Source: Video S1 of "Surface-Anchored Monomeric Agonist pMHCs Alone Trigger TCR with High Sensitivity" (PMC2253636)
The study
The authors build artificial antigen-presenting surfaces with defined components, including fluid lipid bilayers on glass, and test what is needed at the surface to trigger the T cell receptor (TCR).

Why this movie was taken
It tests a bilayer carrying IEk-MCC (MHC class II with a covalently linked moth cytochrome c peptide, the ligand of the AD10 TCR) mixed with GFP-HisTag, a filler protein, at 1:1,000. ICAM-1 is added for adhesion. The cells are primed CD4+ T cells from AD10 TCR transgenic mice, loaded with the calcium dye fura-2. Pseudocolor shows intracellular calcium as the 340 nm/380 nm ratio; no colour bar is visible, but blue is presumably low and green to red higher. Single panel, 40x objective, 25 °C, one image every 5 s for a stated 30 min (the file's 335 frames would cover about 28 min). No clock or scale bar. The movie is identified from its file number and caption; the frames carry no label.

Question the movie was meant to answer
Does calcium in the T cells change over time on this bilayer, and if so in which cells, when and how strongly?

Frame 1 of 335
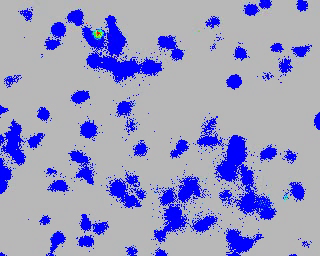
These are primed CD4+ T cells carrying the AD10 receptor, settled on a fluid lipid bilayer that stands in for an antigen-presenting cell. ICAM-1 in the bilayer gives their integrin LFA-1 something to grip, while sparse IEk-MCC, diluted 1:1,000 in GFP filler, is the only specific TCR ligand supplied. In T cells generally, ligand binding leads Lck and ZAP-70 to phosphorylate the receptor complex and LAT. PLCγ1 then makes IP3, the ER releases calcium, and store depletion opens Orai channels, sustaining the rise. Fura-2 reports the end of that chain, so the experiment asks whether scarce ligand, free to diffuse in the membrane, is enough to trigger it.

At the start almost the whole population is at rest: single cells and clumps alike sit at the low end of the ratio scale, so there is little sign of triggering yet. Several cells are elongated, which would fit adhesion or crawling on ICAM-1. The exception is one compact high-ratio spot against a cell in the upper cluster. It may be an early responder, but a small, damaged, calcium-leaky cell could look the same, and one frame cannot separate them. The speckled, incomplete cells probably hold little dye, so their ratios are unreliable.

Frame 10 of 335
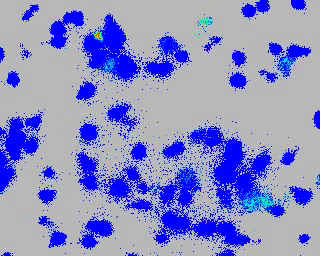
The first T cells are now starting to signal, one at a time. Over about 45 s, a cell in the lower-right cluster begins to rise, its neighbour follows within some 10 s, and both climb to an intermediate ratio. A small cell near the top and one in the upper-right group rise over a similar period. Cells in the upper cluster and the centre are only just leaving baseline, while most others stay low, some shifting position as crawling cells would.

This staggered onset fits each cell needing its own encounters with sparse, mobile IEk-MCC before enough PLCγ1 is active to release calcium. Differences in when cells made contact could add to it. The neighbouring pair may simply have started close together; nothing here shows one triggering the other. The rises build over tens of seconds without falling back, consistent with store release leading into Orai entry, although the ratio cannot separate the two.

The compact high spot has barely changed, making it a poor example of a fresh response; a damaged cell remains possible.

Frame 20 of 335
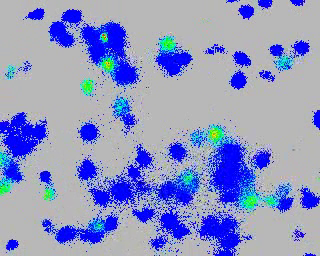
Triggering is spreading through the population cell by cell: over about 50 s roughly ten more T cells leave baseline, while most remain at rest. Isolated cells are among them. One below the upper cluster and one at left go from baseline to a clear rise within 10-15 s, so a responding neighbour is not required, which fits each cell detecting IEk-MCC in the bilayer for itself. Cells in the upper cluster and centre climb more slowly, so onset speed varies, probably with how quickly ligated receptors activate enough PLCγ1.

The strongest responders now reach high ratios at their centres, and no well-loaded cell has returned to baseline. This suggests Orai entry is sustaining the rise, though the interval is short. The upper-right responder stays at an intermediate level.

Responders look smaller, partly because calcium binding dims fura-2 at 380 nm and could shrink the displayed area. The small cell near the top, counted earlier as a responder, fades from view, as does another at right; both are weak evidence.

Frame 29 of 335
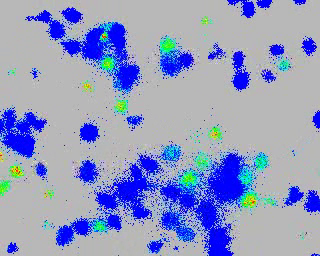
Recruitment continues cell by cell, with at least six more T cells leaving baseline in 45 s, though most remain at rest. Onset is very uneven: a cell at the left edge jumps to an intermediate ratio within one 5 s interval and then climbs high, suggesting abrupt store release followed by Orai entry. The cell right of the large cluster takes about 15 s, while two touching cells below centre have only begun to rise. An isolated cell above centre rises within 10 s but stays low, perhaps because it has engaged too little IEk-MCC.

Earlier responders mostly hold or climb. One at the base of the upper cluster peaks and then eases without reaching baseline, probably as pumps and Orai inactivation balance entry.

Established responders stay almost in place while several resting cells shift and regroup. This fits the known TCR stop signal, in which calcium helps arrest crawling, though this movie does not test causation.

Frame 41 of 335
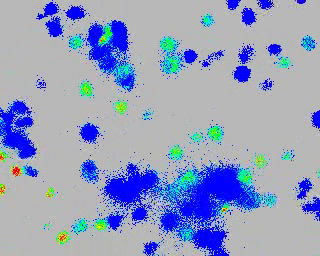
T cells keep switching on individually: about six more leave baseline in 60 s. In the short chain at lower left, the outermost cell climbs from rest to a high ratio over nearly a minute. Its inner neighbour, already touching two responders, rises only about 20-30 s after it, and the far-end cell stays low. That order argues against a simple wave passing along contacts and fits each cell meeting IEk-MCC independently.

The isolated cell above centre, which I suggested had engaged too little ligand, has since reached an intermediate ratio, so it was slow rather than stuck, perhaps building up ligated receptors gradually.

Most responders away from clumps stay elevated, consistent with Orai entry opposed by calcium pumps, and one left-group cell reaches the top of the ratio scale. The responder at the base of the upper cluster falls almost to baseline, through clearance or cover by resting cells. A high-ratio cell at the large cluster's upper left seems instead to skirt its edge and reappear underneath as a compact high spot. It covers about three cell widths in 15-20 s, too fast for crawling, so it may be a loose, possibly dying cell, or two separate objects. The upper cluster's compact spot now extends into a larger raised region, making an adjacent live responder more plausible.

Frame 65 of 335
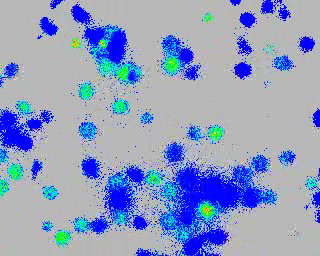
The population passes its calcium peak: the raised share of the displayed cell area climbs from about a third to nearly half by some 65 s, then ebbs as early responders ease while a few T cells still fire. The isolated cell just above the large cluster drops from a high ratio to near baseline in about 60 s, with no cell crowding over it, so calcium clearance can be complete. It is an exception: most isolated early responders settle to a lower but still raised ratio. That peak-then-plateau fits store release followed by weaker Orai entry against pumps, perhaps because scarce IEk-MCC keeps only some PLCγ1 active. Falling cells also look larger again, supporting fura-2's 380 nm dimming as the cause of the earlier shrinkage.

Duration varies between cells. An isolated cell left of centre rises modestly within 20 s, then declines. One inside the large cluster takes over a minute to peak, then eases. The right-hand cell of the central pair sinks to a weak ratio by about 50 s and rises again to an intermediate one, hinting at renewed signalling. At the upper cluster's tail, a second cell about a cell's width from the earlier base responder climbs to a high ratio for the first time. Most declining cells have not yet resumed obvious crawling.

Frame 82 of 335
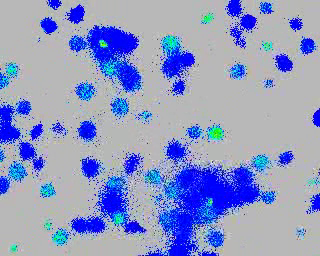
Recovery now outpaces recruitment: over about 85 s many responding T cells fall toward baseline while only a few rise, so population calcium ebbs without a shared rhythm. In the trio right of the upper cluster, the high cell drops within 15 s and is near baseline by about 55 s, while its touching upper neighbour climbs. Such opposite behaviour in contact fits private TCR input rather than shared signal. The bright responder in the large cluster also collapses, and one in the lower-left chain finishes its return over about 30 s, probably because clearance exceeds Orai entry once PLCγ1 activity wanes.

Recruitment has not stopped: a resting cell at upper right switches on within the last 15 s. The right-hand cell of the central pair stays high throughout, perhaps holding more ligated receptors. An isolated cell at lower left repeatedly dips and recovers, hinting at oscillation.

The raised region around the compact spot has faded while the spot persists, so they are probably separate: a live cell that recovered, and a possibly damaged one.

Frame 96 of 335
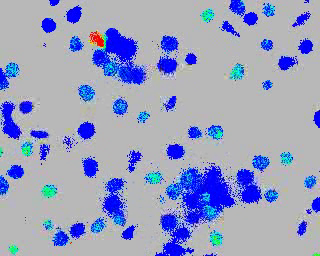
The population is now in asynchronous, repeated signalling: over 70 s some T cells recover while others fire, several for a second time. Of two isolated cells below the upper cluster, both earlier responders still slightly raised, one rises again within 10 s and ebbs over about a minute; the other only flickers up for one frame about 45 s in, which is weak evidence. The first cell's rebound strengthens the case for oscillation, probably repeated store release and refilling under intermittent TCR input. The right-hand cell of the central pair, well raised until now, loses more than half its ratio within about 20 s.

New recruits include a cell right of the large cluster and one in the left group. The cell that had just fired at upper right keeps climbing slowly. Several baseline cells at upper right are elongated, consistent with crawling on ICAM-1.

The cell around the compact spot flares within 10 s, then reaches the highest ratio in the field. My separation of spot and cell now looks doubtful; either strong TCR signalling or membrane leak could explain this. The large cluster's apparent loosening may partly reflect sharper focus.

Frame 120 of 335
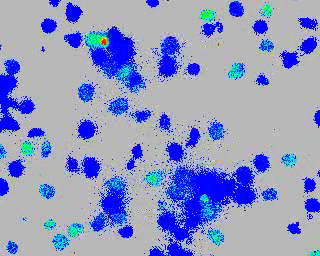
The T cells keep signalling out of phase, some pulsing and others holding a raised level. The responder just left of the large cluster ebbs over about a minute, then rebounds within the last 20 s. One of the isolated cells below the upper cluster makes two small rises in the first 70 s without fully recovering between them. Several cells at upper right stay raised throughout with only small fluctuations. Repeated PLCγ1 activation by scarce, mobile IEk-MCC could produce both patterns, as could cycles of store release on top of continuing Orai entry.

In the lower-left chain, the cell nearest the central column fires first, then falls as two others rise; the in-between cell fires last, again unlike a simple contact wave. A left-group cell peaks very high around 70-90 s and is falling by 120 s.

The flaring upper-cluster cell stays near the top of the scale for about 70 s, then drops to an intermediate ratio while its compact spot stays high, making permanent leak unlikely for the cell and reviving their separation. The central pair's left cell, now near baseline, elongates and shifts, suggesting that recovery can permit renewed crawling.

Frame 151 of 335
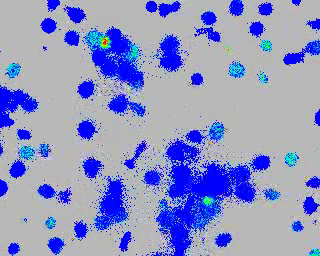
The T cells are recovering more than they are firing: over about 155 s several return to baseline, including the two isolated cells below the upper cluster, two responders at upper right and one below the large cluster. These recoveries end long responses: both isolated cells had been raised, with dips, for most of 9 min. Repeats and plateaus coexist. The cell just left of the large cluster gives the clearest repeat, dipping within 25 s, returning to an intermediate ratio by about 75-105 s, then reaching baseline by 155 s. This supports real oscillation, probably store release and Orai entry alternating with clearance while scarce IEk-MCC keeps PLCγ1 only intermittently active. Other upper-right cells remain raised throughout, which suggests continuing entry. A left-group cell falls and partly rises again, an isolated cell at upper left refires from baseline within 10 s, and the flaring upper-cluster cell briefly climbs again.

In the large cluster, one cell peaks and falls while a compact spot at its edge stays raised, resembling the upper-cluster spot; both may be small, calcium-leaky cells.

A baseline cell above the large cluster stretches out and crawls against its neighbour, showing that low-calcium cells remain motile.

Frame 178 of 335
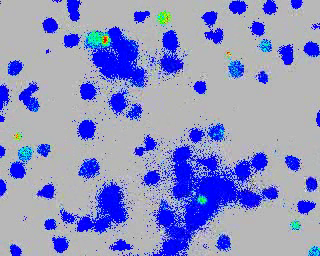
T cell signalling persists as unsynchronised pulses and a few long plateaus over these 135 s, with scattered new firing against general recovery. The right-hand cell of the pair above the large cluster falls to baseline within 20 s, flickers up at about 65 s, rises steadily from about 85 s to a peak near 120 s, then drops sharply while its neighbour stays low. This repeat strengthens the case for cell-autonomous oscillation, probably intermittent PLCγ1 activity driving store release and Orai entry against clearance. One upper-right cell instead stays raised for nearly the whole interval, so continuing entry is also possible on this surface. Within the large cluster, two cells flare and recover separately while the compact spot persists.

Recruitment also continues. A mobile cell at the top leaves baseline by about 70 s and climbs to a high ratio over the next minute as it separates from its partner. A low-ratio cell in the left group rises from about 80 s, then dwindles to a tiny high-ratio remnant. Strong calcium could dim its 380 nm signal this way, but so could dye loss or damage.

Several low-calcium cells change shape and disperse, consistent with renewed crawling on ICAM-1.

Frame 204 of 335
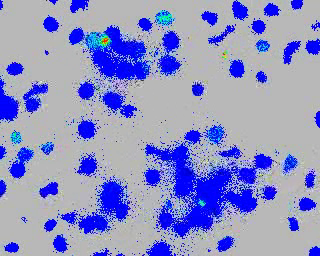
The T cells continue to drift toward rest over these 130 s, and the new pulses are mostly weak and short. The right-hand cell of the pair above the large cluster falls to baseline by 45 s, then makes another small rise from about 85 s. The cells beside the large cluster's left edge and beside the flaring upper-cluster cell each rise slightly and recover. Sparse IEk-MCC is probably activating PLCγ1 too briefly to sustain Orai entry, although TCR downregulation or adaptation could also weaken responses.

The mobile cell at the top holds high for about a minute, then eases. The left group's tiny remnant enlarges as its ratio falls, favouring fura-2's 380 nm dimming over the dye loss I raised. The large cluster's compact spot fades and returns, weakening the permanent-leak idea, though overlapping cells could mask it.

A lower-right responder reaches baseline within 45 s and later elongates, while low-calcium cells at upper right stretch markedly, consistent with crawling on ICAM-1.

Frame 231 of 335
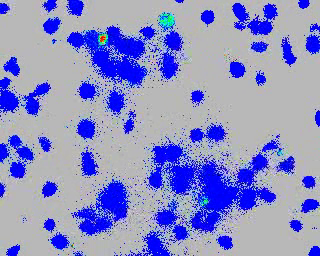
The T cells are now almost all back at resting calcium, and the few remaining pulses are small. Over these 135 s the mobile cell at the top gives the only substantial activity: it never reaches baseline, wavering between a weak and an intermediate ratio and standing highest at about 95 and 120 s before easing. This is probably Orai entry repeatedly boosted by renewed PLCγ1 activity before clearance was complete. The right-hand cell of the pair above the large cluster makes another slight rise at 45 s and is at rest by 90 s, and an upper-right cell shows a similarly weak pulse.

The left group's former remnant reaches baseline by about 115 s as a full-sized cell, so it was intact and had retained its dye. The cell beside the upper compact spot fades while the spot stays high, again favouring two separate objects.

Low-calcium cells at the large cluster's edges separate and rearrange, consistent with crawling on ICAM-1. Whether scarce ligand or desensitised TCR signalling limits them remains unresolved.

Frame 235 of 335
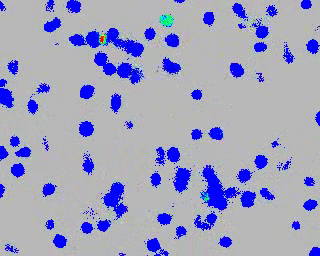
The T cells remain almost uniformly at resting calcium over these 20 s, with no sustained new firing. The mobile cell at the top holds its intermediate ratio, so its clearance has paused or is too slow to see here, probably because some Orai entry still balances the pumps. The right-hand cell of the pair above the large cluster flickers up for one frame, too briefly to count as a pulse.

Nearly every cell appears to shrink at once while its ratio stays low, so this is probably a focus or signal-threshold change, not contraction, dye loss or the calcium-dependent dimming I described earlier.

The sharper view resolves much of the clumps into separate resting cells in contact. The upper compact spot sits at the edge of a round, low-calcium cell, strengthening the case for two objects. It also means that some of the cluster loosening I read as crawling may have been changing haze between cells.

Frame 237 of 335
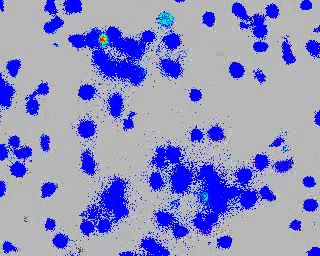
The T cells stay at resting calcium over these 10 s, with no convincing new firing. The mobile cell at the top steps down from an intermediate to a lower ratio, so the pause I described was brief and clearance is probably again outpacing Orai entry. This remains tentative, because the imaging conditions change over the same interval.

Nearly all the cells regain their former apparent size within one 5 s interval, and dim cells fill in without a change in ratio. Such rapid, shared reversal supports the focus or threshold explanation: the cells did not contract or lose dye and then recover. The haze also bridges neighbouring cells again, so the renewed clumping is not aggregation.

The upper compact spot stays high beside resting cells. The large cluster's spot dims slightly, but signal from its low-calcium neighbours could dilute it. The faint raised specks left of that cluster and at right carry too little dye to count as recruits.

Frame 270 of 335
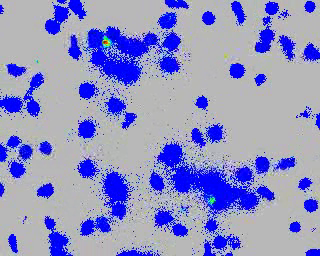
The T cells are nearly all at resting calcium, and over these 165 s only two isolated cells show clear activity. The mobile cell at the top rises again to an intermediate ratio by 30 s, falls to a weak one by about 60 s, lingers there, and is at baseline from about 130 s. The step down I read as clearance taking over was therefore just a dip; probably Orai entry was boosted once more before pumps brought calcium down. A small cell at upper right holds a slight rise from about 55 to 115 s, then recovers. The right-hand cell of the pair above the large cluster only flickers up for one frame at 110 s, leaving a barely visible tail, too brief to count as a firm pulse. Scarce ligand or desensitised TCR signalling would still explain such weak activity.

Resting cells remain motile: one leaves the upper cluster's left edge and stretches out, and others disperse below the large cluster. An elongated cell in the left column rounds up without a visible calcium rise, so rounding alone does not indicate triggering. Both compact spots persist.

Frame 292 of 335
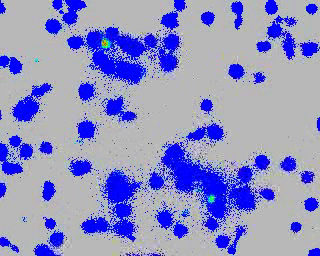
The T cells stay at resting calcium apart from the mobile cell at the top, which makes two short, separate pulses. It is raised to a low-intermediate ratio within the first 10 s and nearly back at baseline by 25 s, then rises more faintly at about 55 s and fades over the next 25 s or so. This cell can still restart from rest, probably through brief PLCγ1 activity that releases some store calcium and opens few Orai channels. The right-hand cell of the pair above the large cluster, the other repeat pulser, shows at most a trace of a rise.

Most of the activity is now movement. In the left group, two resting cells come together into one rounded mass over about 75 s, while a third keeps a thin connection to them and swings round. None shows a calcium rise, further evidence that contact between T cells does not itself trigger signalling here. Another low-calcium cell crawls in beside the lower-left chain, and one at lower right draws out into a thin shape, both consistent with LFA-1 grip on ICAM-1. Both compact spots persist.

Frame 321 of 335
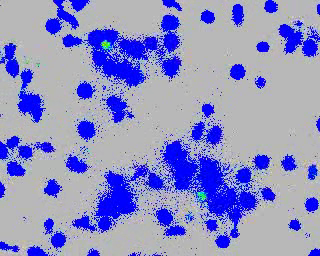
The T cells remain almost entirely at resting calcium, while movement continues around two weak new pulses. Both come from the top cell of the column right of the upper cluster, the mobile repeat pulser. It rises slightly at about 10 s and is at rest again by 25 s, then makes a weaker rise between about 90 and 120 s and is at baseline by 145 s. Such small, self-limited rises would fit brief PLCγ1 activity with little Orai entry, so some TCR triggering probably still occurs.

Low-calcium cells keep rearranging, consistent with crawling on ICAM-1. The lower-left chain packs into a denser mass, one dim cell leaves it toward its neighbour, and the large cluster opens into two lobes. The left cell of the pair above rounds up and then elongates again without a calcium rise.

The large cluster's compact spot ends up at the exposed edge of its resting neighbours and stays raised, favouring a separate object, perhaps a small leaky cell. The upper spot eases modestly but persists.

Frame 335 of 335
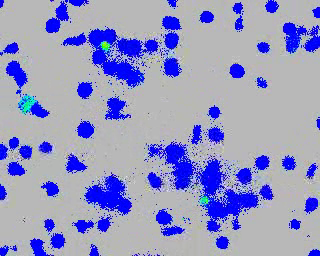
One T cell in the left group fires late, showing that some cells can still signal strongly after almost 28 min. It leaves baseline by about 25 s, reaches a clear intermediate ratio by 35 s, peaks around 45-60 s and has eased only slightly by 70 s. This is larger than the other recent pulses, probably because IEk-MCC engagement activated enough PLCγ1 for store release and some Orai entry. Desensitisation is therefore not complete in every cell, and chance encounters with scarce ligand remain a good explanation for the irregular timing.

The responder belongs to the rounded mass formed earlier, but it fires minutes after that contact and its touching partner stays at rest, again favouring private TCR input. Contact cannot be wholly excluded.

The other cells stay low. The lower-left chain spreads sideways and a cell beside the upper cluster stretches out, consistent with crawling on ICAM-1, though thinning haze exaggerates some separation. Both compact spots persist, unlike the pulses of live responders.

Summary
Primed T cells grip ICAM-1 through LFA-1 and use the AD10 TCR to find sparse, mobile IEk-MCC. In T cells generally, this activates PLCγ1, releases ER calcium and opens Orai channels; fura-2 reports only the resulting calcium.

Almost all the cells began at rest. The first fired within about 45 s, and recruitment continued cell by cell, through isolated and clustered cells alike. Individual rises took from 5 s to over a minute. The response peaked at about 4.5 min, when nearly half of the displayed cell area was raised, then ebbed. A few cells recovered within about 3 min, but twelve of fourteen followed cells stayed above rest for more than 5 min in total, usually a high peak followed by a lower, fluctuating plateau. Some pulsed out of phase on the way down, probably as PLCγ1 activity came and went against clearance. By 19 min nearly all were at rest, with a few weak pulses afterwards and one clear response in the left group at about 27 min. Two compact high-ratio spots recurred or persisted; the authors' captions for Videos S7 and S8 call continuously high cells dead.

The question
Calcium does change on this bilayer. Many T cells rise from rest, at different times and to intermediate or high ratios, but others show no clear response. Frame 1 shows the resting start, frames 10-41 recruitment, frame 54 the peak, frames 82-151 recovery with plateaus and repeat pulses, and frames 231-237 near-complete rest; frame 335 shows a late responder.

The companion control with only GFP-HisTag (Video S2) stays at rest, with about 1% raised area at most against 46% here, so IEk-MCC is the likely cause if both share one ratio scale. Other work also finds that single, freely diffusing IEk-MCC can activate T cells (PMC10626418). Which cells respond, and how strongly, is only partly answered: clumps, haze and weakly loaded cells prevent a reliable count, and the ratio is uncalibrated.

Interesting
1. Responses fade over about 15 min, yet one cell fires clearly at about 27 min. Scarce ligand engagement or adaptation could explain this. I am confident of the decline, but unsure of the cause. Vary IEk-MCC density, track labelled ligand and measure surface TCR; add fresh ligand late to test whether quiet cells remain responsive.

2. Touching T cells often signal independently: one falls as its neighbour climbs (frames 65-82), and a merged pair has one responder (frame 335). This suggests private TCR input, with moderate confidence because overlap and delayed contact effects remain possible. Compare paired and isolated cells at low density, using calcium imaging with single-molecule ligand tracking.

3. In the first 5 min, resting cells moved about three times as far per 30 s as strong responders, as a TCR stop signal would predict. After 17 min this gap was gone, and resting cells moved less than those on the control, so arrest may outlast the calcium rise. Confidence is moderate: haze confuses outlines and the cells are not independent samples. Track cells in brightfield, then clamp calcium with BAPTA or block Orai to separate calcium from other TCR signals.

